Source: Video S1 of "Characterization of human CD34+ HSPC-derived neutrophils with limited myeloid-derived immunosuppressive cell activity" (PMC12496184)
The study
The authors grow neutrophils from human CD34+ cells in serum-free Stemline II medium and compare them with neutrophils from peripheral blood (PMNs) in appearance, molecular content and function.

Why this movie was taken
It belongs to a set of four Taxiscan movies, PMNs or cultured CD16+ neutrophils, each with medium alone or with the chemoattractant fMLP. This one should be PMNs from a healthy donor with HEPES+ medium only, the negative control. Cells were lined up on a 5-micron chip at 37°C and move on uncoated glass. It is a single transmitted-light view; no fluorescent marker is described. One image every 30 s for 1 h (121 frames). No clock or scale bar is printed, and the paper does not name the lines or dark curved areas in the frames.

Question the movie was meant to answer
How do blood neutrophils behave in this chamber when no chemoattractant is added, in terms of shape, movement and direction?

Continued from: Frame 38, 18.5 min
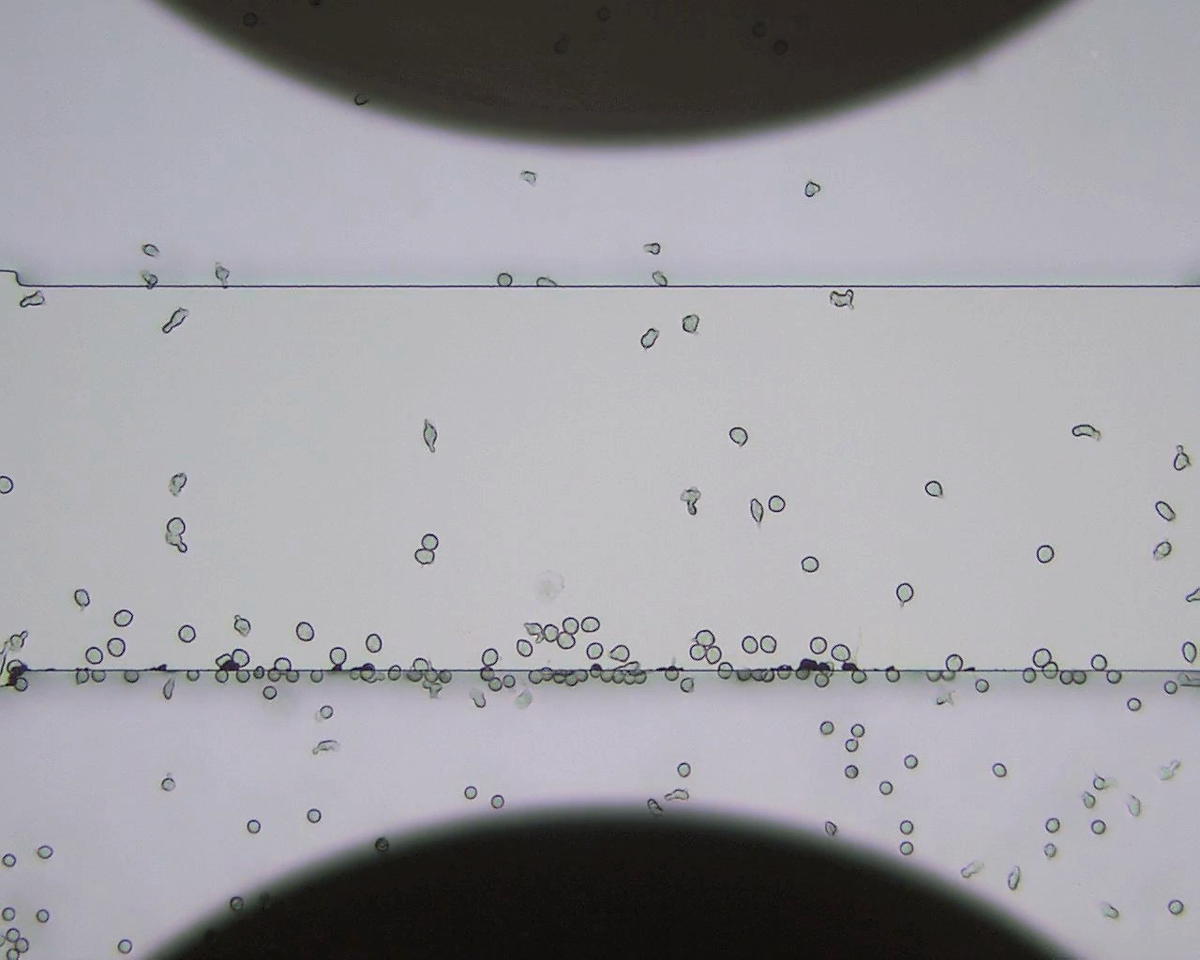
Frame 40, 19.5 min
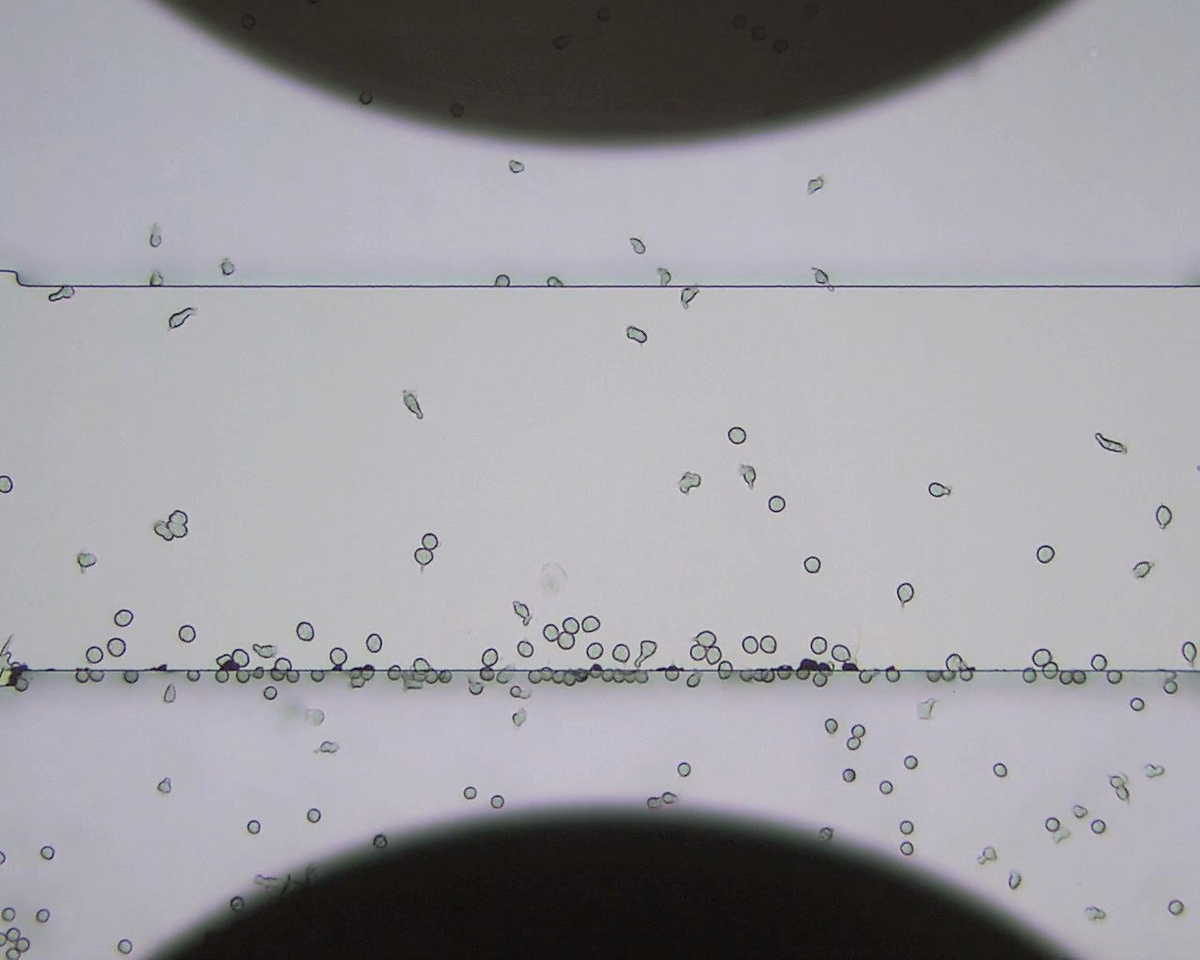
Neutrophil meetings now have two outcomes, so contact alone does not decide whether a crawler stays. In the mid-gap, one crawler heads back toward the loading edge and meets a stationary round cell within 30 s. The crawler already touching that cell slides around it, and by 19.5 min all three form a compact cluster. Elsewhere, a crawler beside another round cell simply leaves, gaining nearly two cell diameters inward. The cluster could be a chance collision held by integrin adhesion such as Mac-1, or local attraction through LTB4. Nothing else converges on it, so swarming is not shown.

Headings remain mixed. One neutrophil crosses the far edge with its tail trailing and another has just reached it, while others run sideways or back. A cell near that edge swings its long axis with little displacement, probably choosing a new front. A rounded mid-gap cell regains a small projection, supporting reversible pausing. This still fits weak or no external guidance.

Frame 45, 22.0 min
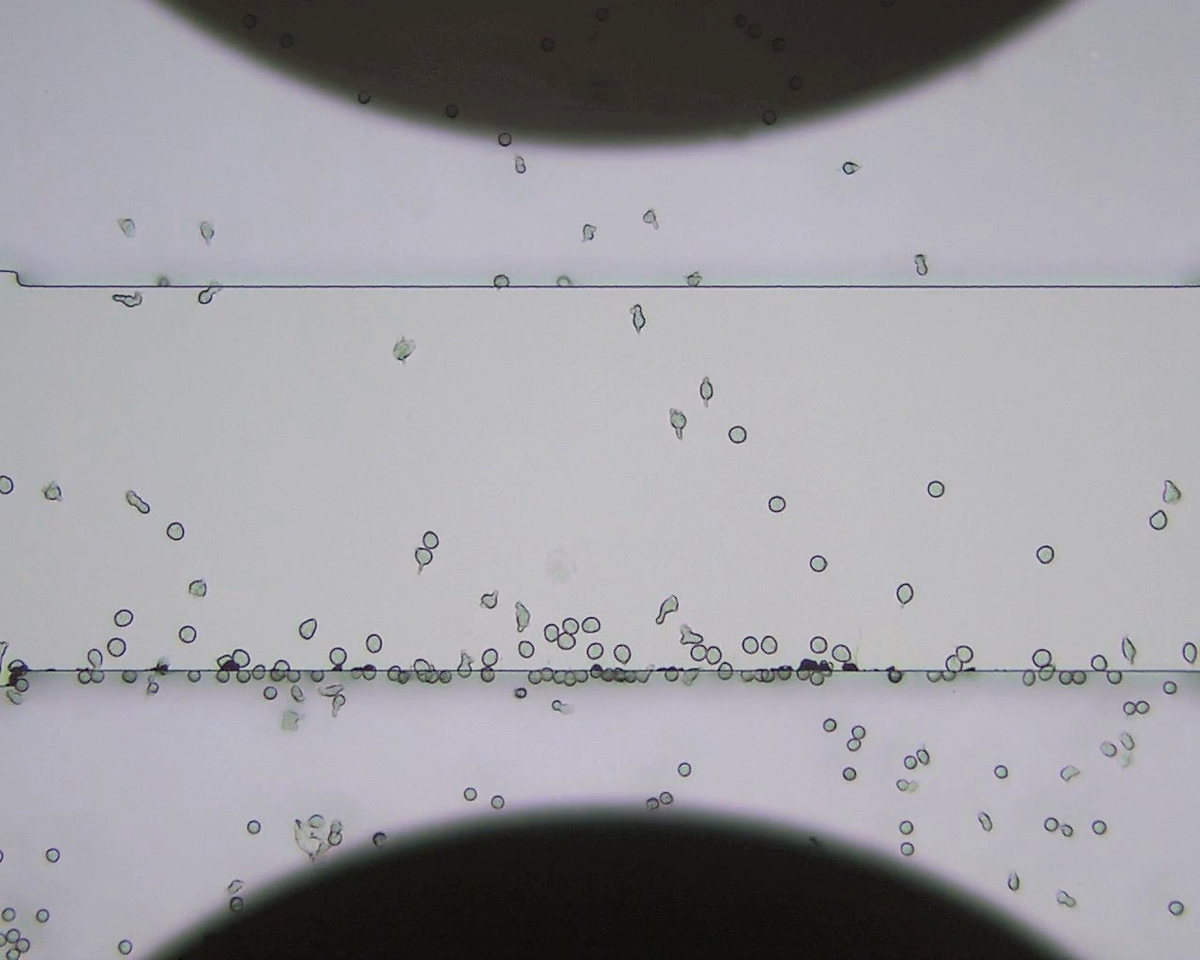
The three-cell cluster has already come apart, so lasting adhesion or swarming is unlikely there. Within about a minute its two crawling neutrophils separate in opposite directions, one inward and one toward the loading edge, leaving the round cell in place. That favours a chance collision with weak, reversible contact. In the open compartment, though, a loose, irregular clump has moved up to a stationary round cell; it could be a small aggregate or passively drifting material.

Recruitment from the crowded edge continues. One round cell there elongates over about 90 s, another polarised cell gains roughly two diameters inward, and a third enters from the open compartment. A nearby crawler advances, then turns back.

Mid-gap, two neutrophils crawl inward on parallel courses with tails trailing. They have left the lone inert cell behind and pass close to another neutrophil that was itself a crawler until a few minutes ago; neither round cell responds. Another crawls back obliquely. Local alignment thus coexists with reversal, still fitting weak guidance, and passing neighbours do not wake a paused cell. Round cells newly appearing beyond the far edge lack crawling tracks, so counting cells outside would overestimate migration.

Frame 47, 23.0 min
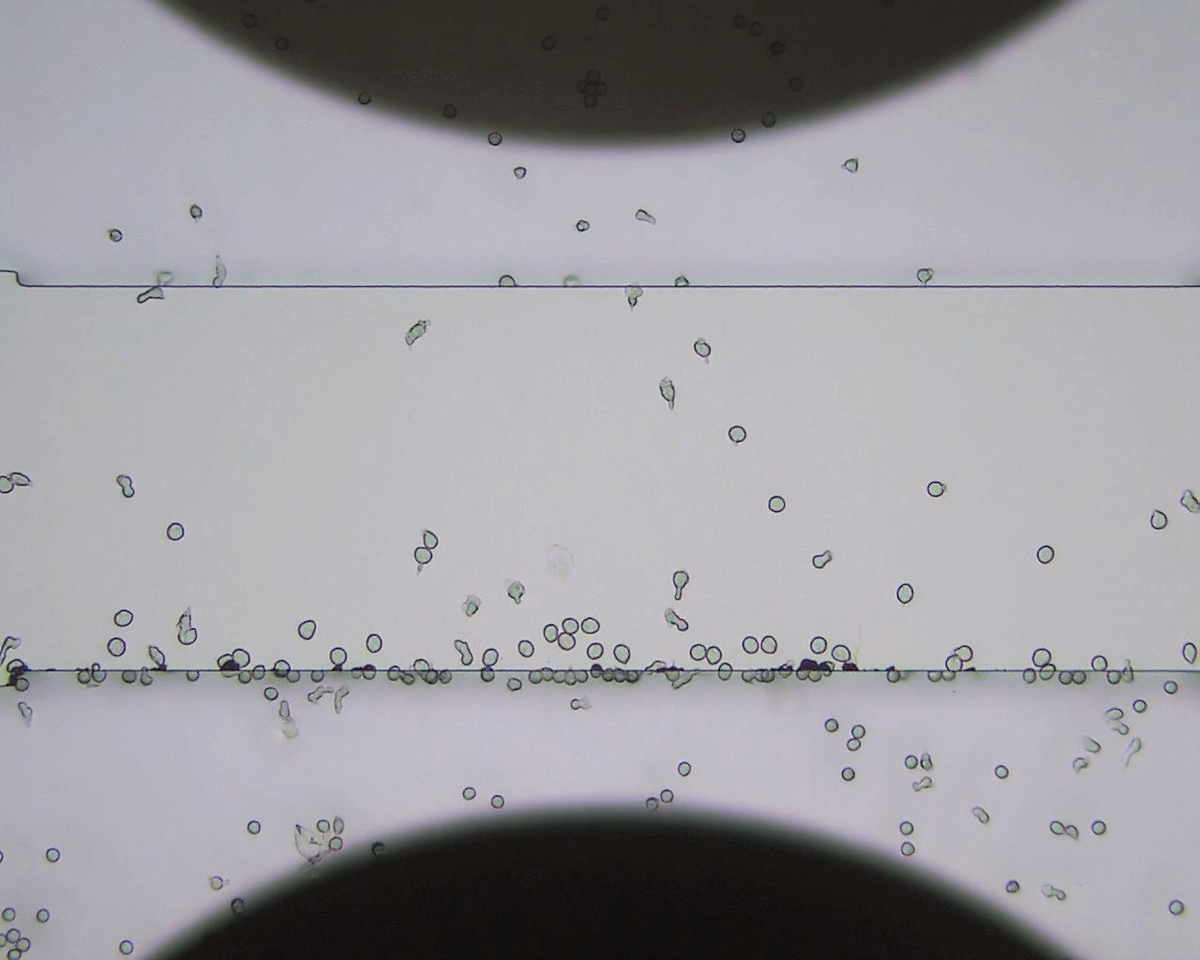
Paused crawlers are trying to start again. One mid-gap neutrophil that was round a minute ago sprouts a small projection, then becomes elongated and knobbed with almost no displacement. It is the cell that stopped crawling at about 16 min and has since pushed out and lost projections at 17.5 and 21 min. Another former crawler, round since about 6.5 min, gains a point at 22.5 min while touching a second paused cell. Stopping therefore leaves the polarity machinery responsive, even though the lone round cell stays inert. Local Rac activation with myosin contraction could break symmetry this way without an external cue.

Polarity collapses beyond the far edge: at least three irregular neutrophils become round within the minute. Lower adhesion outside the shallow gap may contribute, though cells also round inside it.

The two parallel crawlers continue inward, one gaining about two diameters, and another cell crosses the far edge. Meanwhile, one crawler retreats about two diameters and meets a round cell, while another meets one by crawling sideways. These opposing headings still favour weak guidance. A compact cluster of several cells appears beyond the far edge within 30 s, too abruptly for crawling, so it probably drifted in and is not evidence of swarming.

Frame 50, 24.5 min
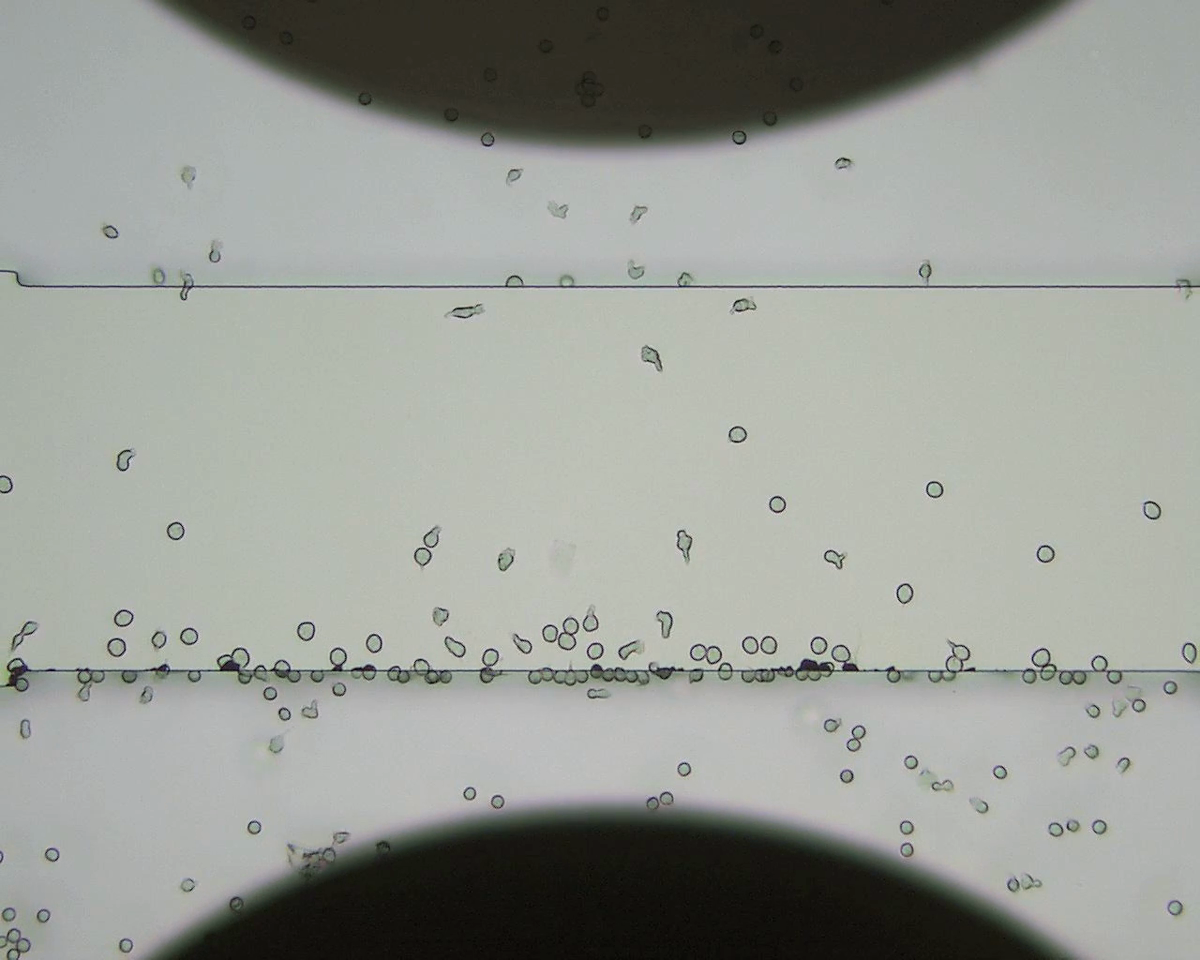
The neutrophil population is still recruiting from its resting pool. Close together just inside the loading edge, two round cells taper and elongate over 90 s and a third sprouts a point in the last 30 s, while adjacent round cells stay unchanged. A shared local stimulus such as LTB4 is possible, but differing cell thresholds must also matter.

Beyond the far edge, at least three rounded neutrophils become irregular again, and two move about two diameters. This weakens my suggestion that low adhesion there caused the rounding; fluctuating front signalling fits better. Inside the gap, one cell goes from round to knobbed and back within 90 s, almost in place.

The parallel courses have ended: one crawler continues inward while its partner turns along the far edge, as does a separate crawler. The edge may deflect some cells, yet another crosses it. Nearer the loading edge, two crawlers advance while another veers sideways and slightly back, so guidance still looks weak.

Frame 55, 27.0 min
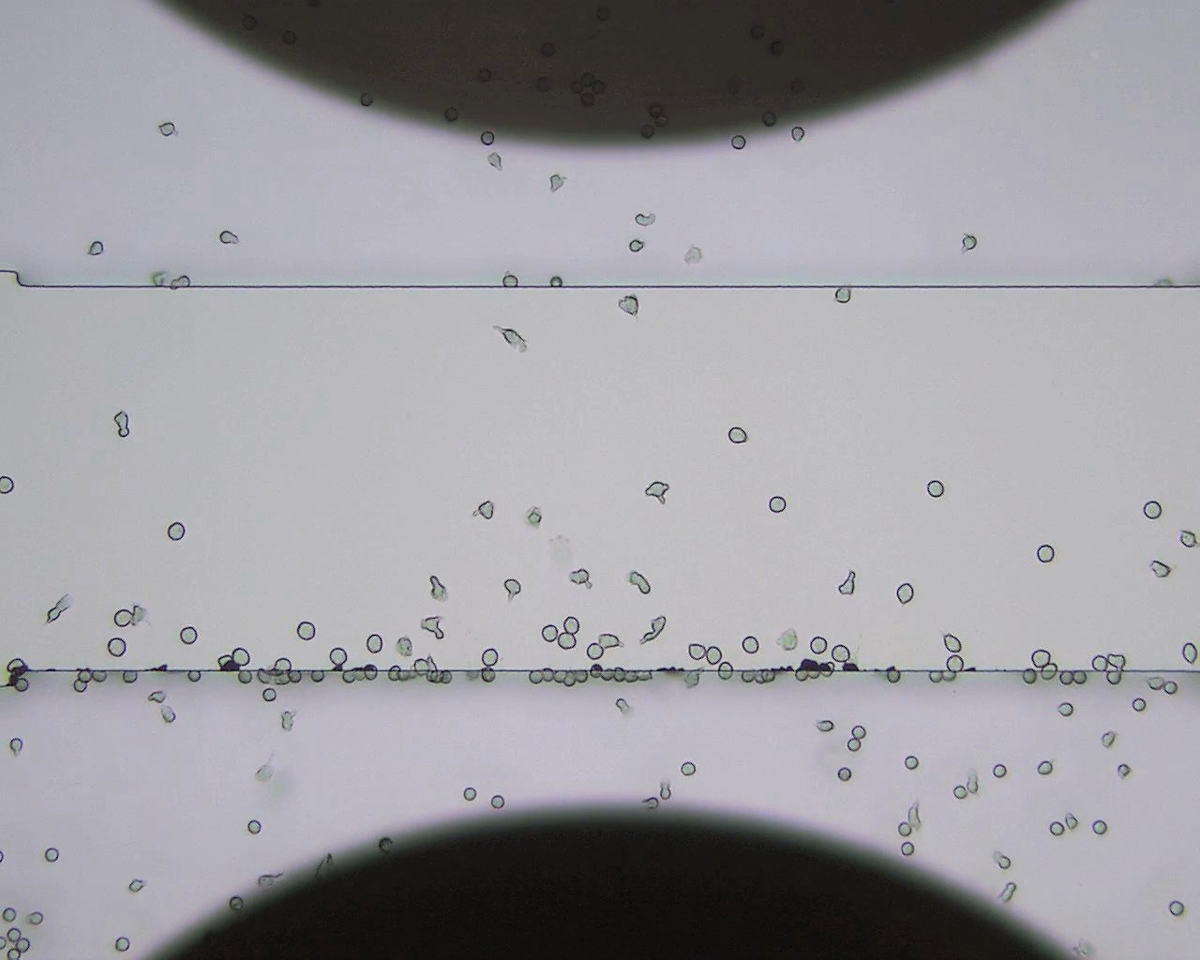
The resting pool is now supplying true crawlers, not just cells that twitch. The cell that sprouted a point at 24.5 min has elongated and advanced about three diameters inward, and a tapered neighbour goes slightly farther. For these cells, breaking symmetry led to productive movement, probably once a stable actin-rich front was coupled to rear contraction. Yet another crawler among them retreats to the loading edge, so shared position does not impose a shared heading.

In the mid-gap, two paused neutrophils that had touched for about 15 minutes both restart and part by 25.5 min. They had crawled there early; one stayed round from about 6.5 to 22.5 min, the other mostly from 13 min, keeping only a small tail. One now heads back toward the loading edge while the other moves off sideways and inward. After so long together, contact alone is a poor explanation; slow, spontaneous recovery of front signalling fits better, though one cell's restart could have stirred the other.

The two cells travelling along the far edge now diverge. One swings back into the gap with its tail trailing; the other runs five or six diameters sideways, then rounds up at the lip. The edge may deflect crawlers, but does not fix their choice. The lone round cell stays inert. Guidance still looks weak.

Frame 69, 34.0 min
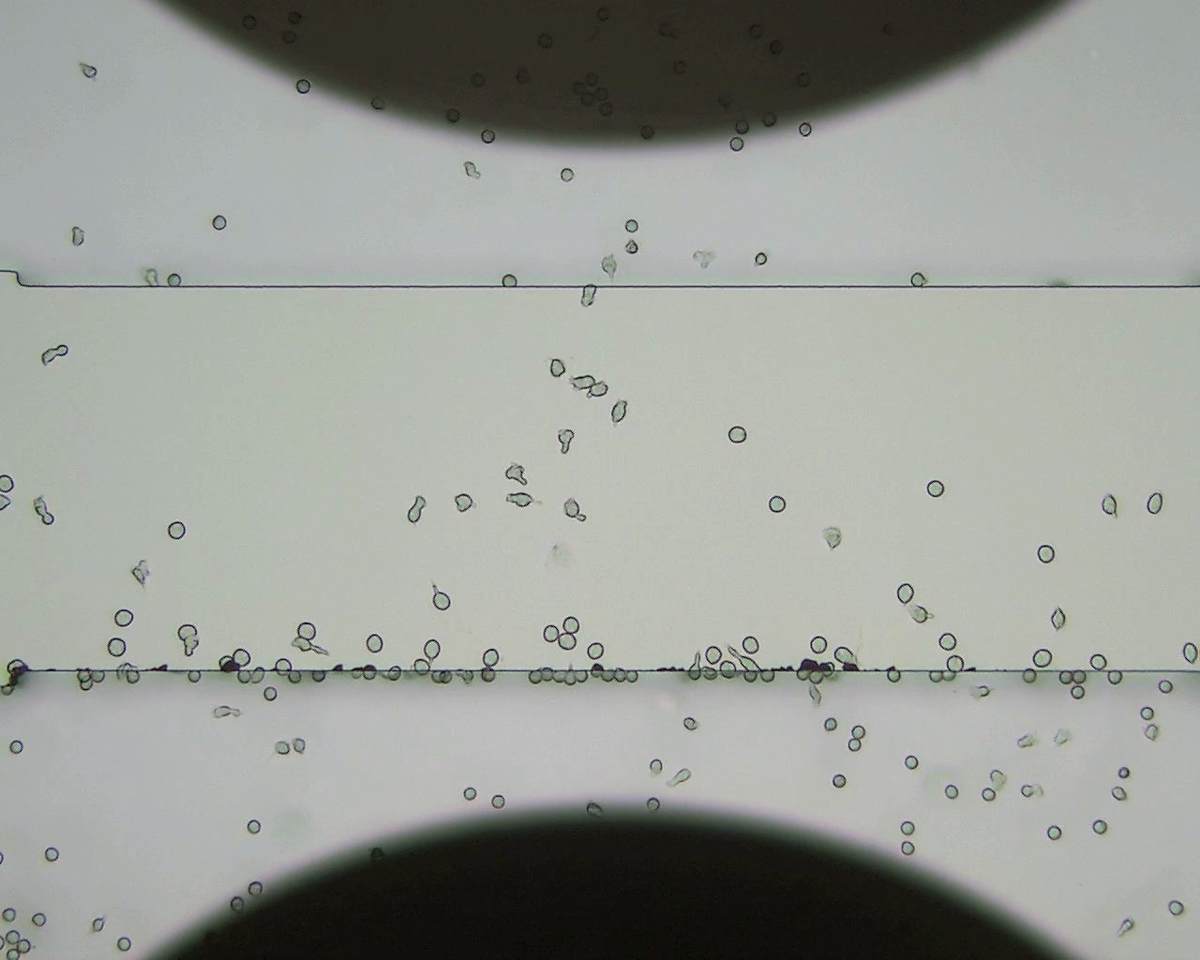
Neutrophils in the middle of the gap now move as a loose stream, the strongest hint so far of local coordination. Crawlers that were scattered near the loading edge advance, many with tails trailing. The one ahead covers roughly six or seven diameters toward a neutrophil lingering below the far edge, which itself drifts sideways and slightly back. Others close in behind, and by 34 min two touch. LTB4 relay between cells could do this, but so could similar courses out of a crowded patch. The stream is no swarm: it forms no tight cluster, and one crawler veers away. It also passes a small, faint, stationary body, making that an unlikely focus.

Crossing the far edge is reversible. A crawler joins a round cell at the lip by 29.5 min; later one of the two moves back into the gap while the other stays outside. This argues against a strong outward cue.

One long-stationary round cell briefly sprouts a projection, then rounds in place, so immobility does not mean inert.

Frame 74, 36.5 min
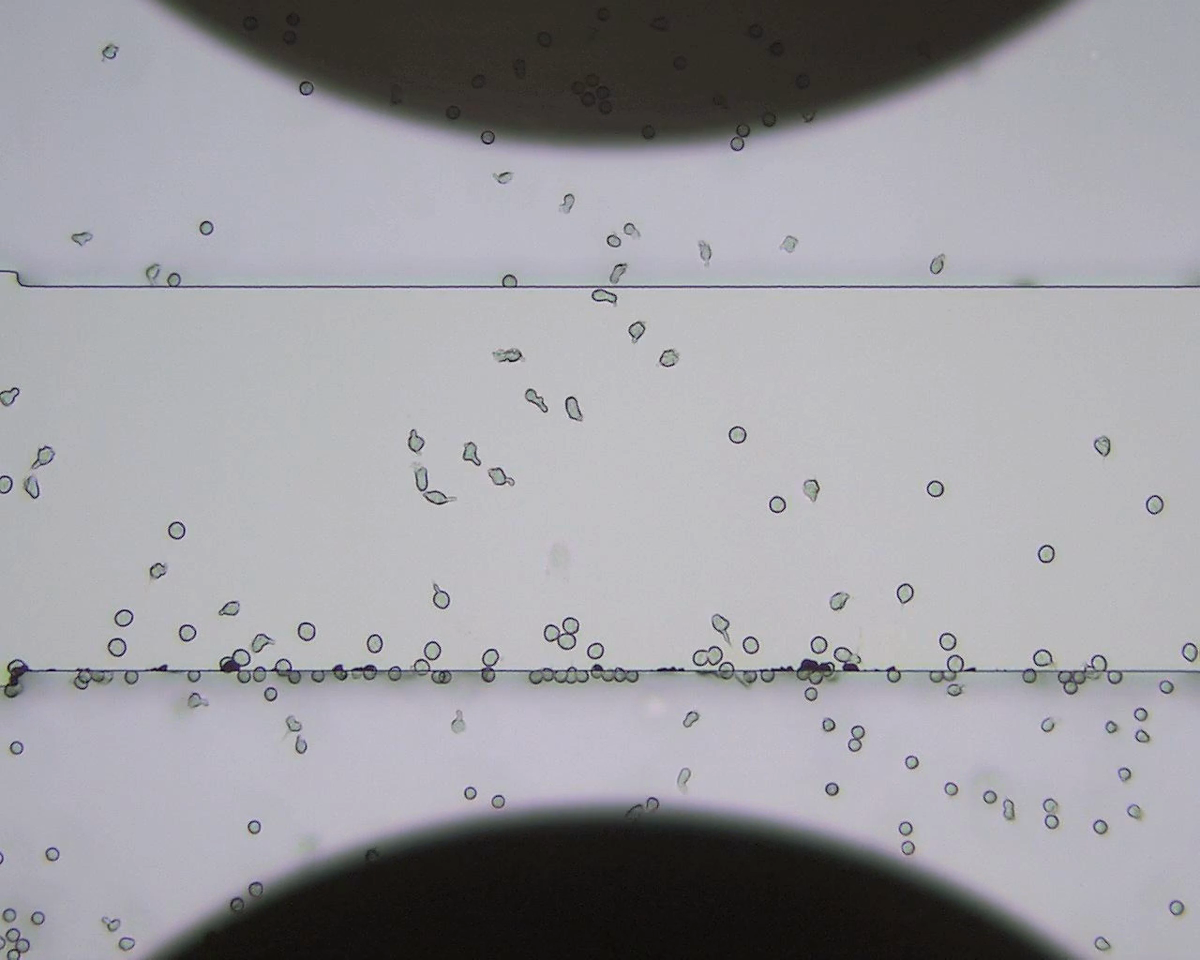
The mid-gap stream has broken up, so any coordination is short-lived and shared only by small groups of neutrophils. The touching pair at its head separates within 30 s: one cell joins a new partner and heads toward the far edge, while the other meets two crawlers that then move off the opposite way. Behind them, three trailing neutrophils turn sideways together, tails behind, and travel about three to five diameters toward one that hardly shifts. Another reaches it first; the two touch, then one leaves inward as a third arrives. This local convergence strengthens the case for a cell-made cue such as LTB4, but contact guidance or similar turns by chance remain possible, and no lasting cluster forms.

Round cells still do not hold crawlers: three near the loading edge lose their neighbours, yet stay put. The neutrophil that restarted at about 25 min and crawled back toward that edge has been stalled since about 30 min. It keeps a thin process on the side it came from, probably a tail it never retracted rather than a new front, so a restart need not last. Beyond the far edge, several round neutrophils become irregular and shift, again showing reversible polarity outside the gap.

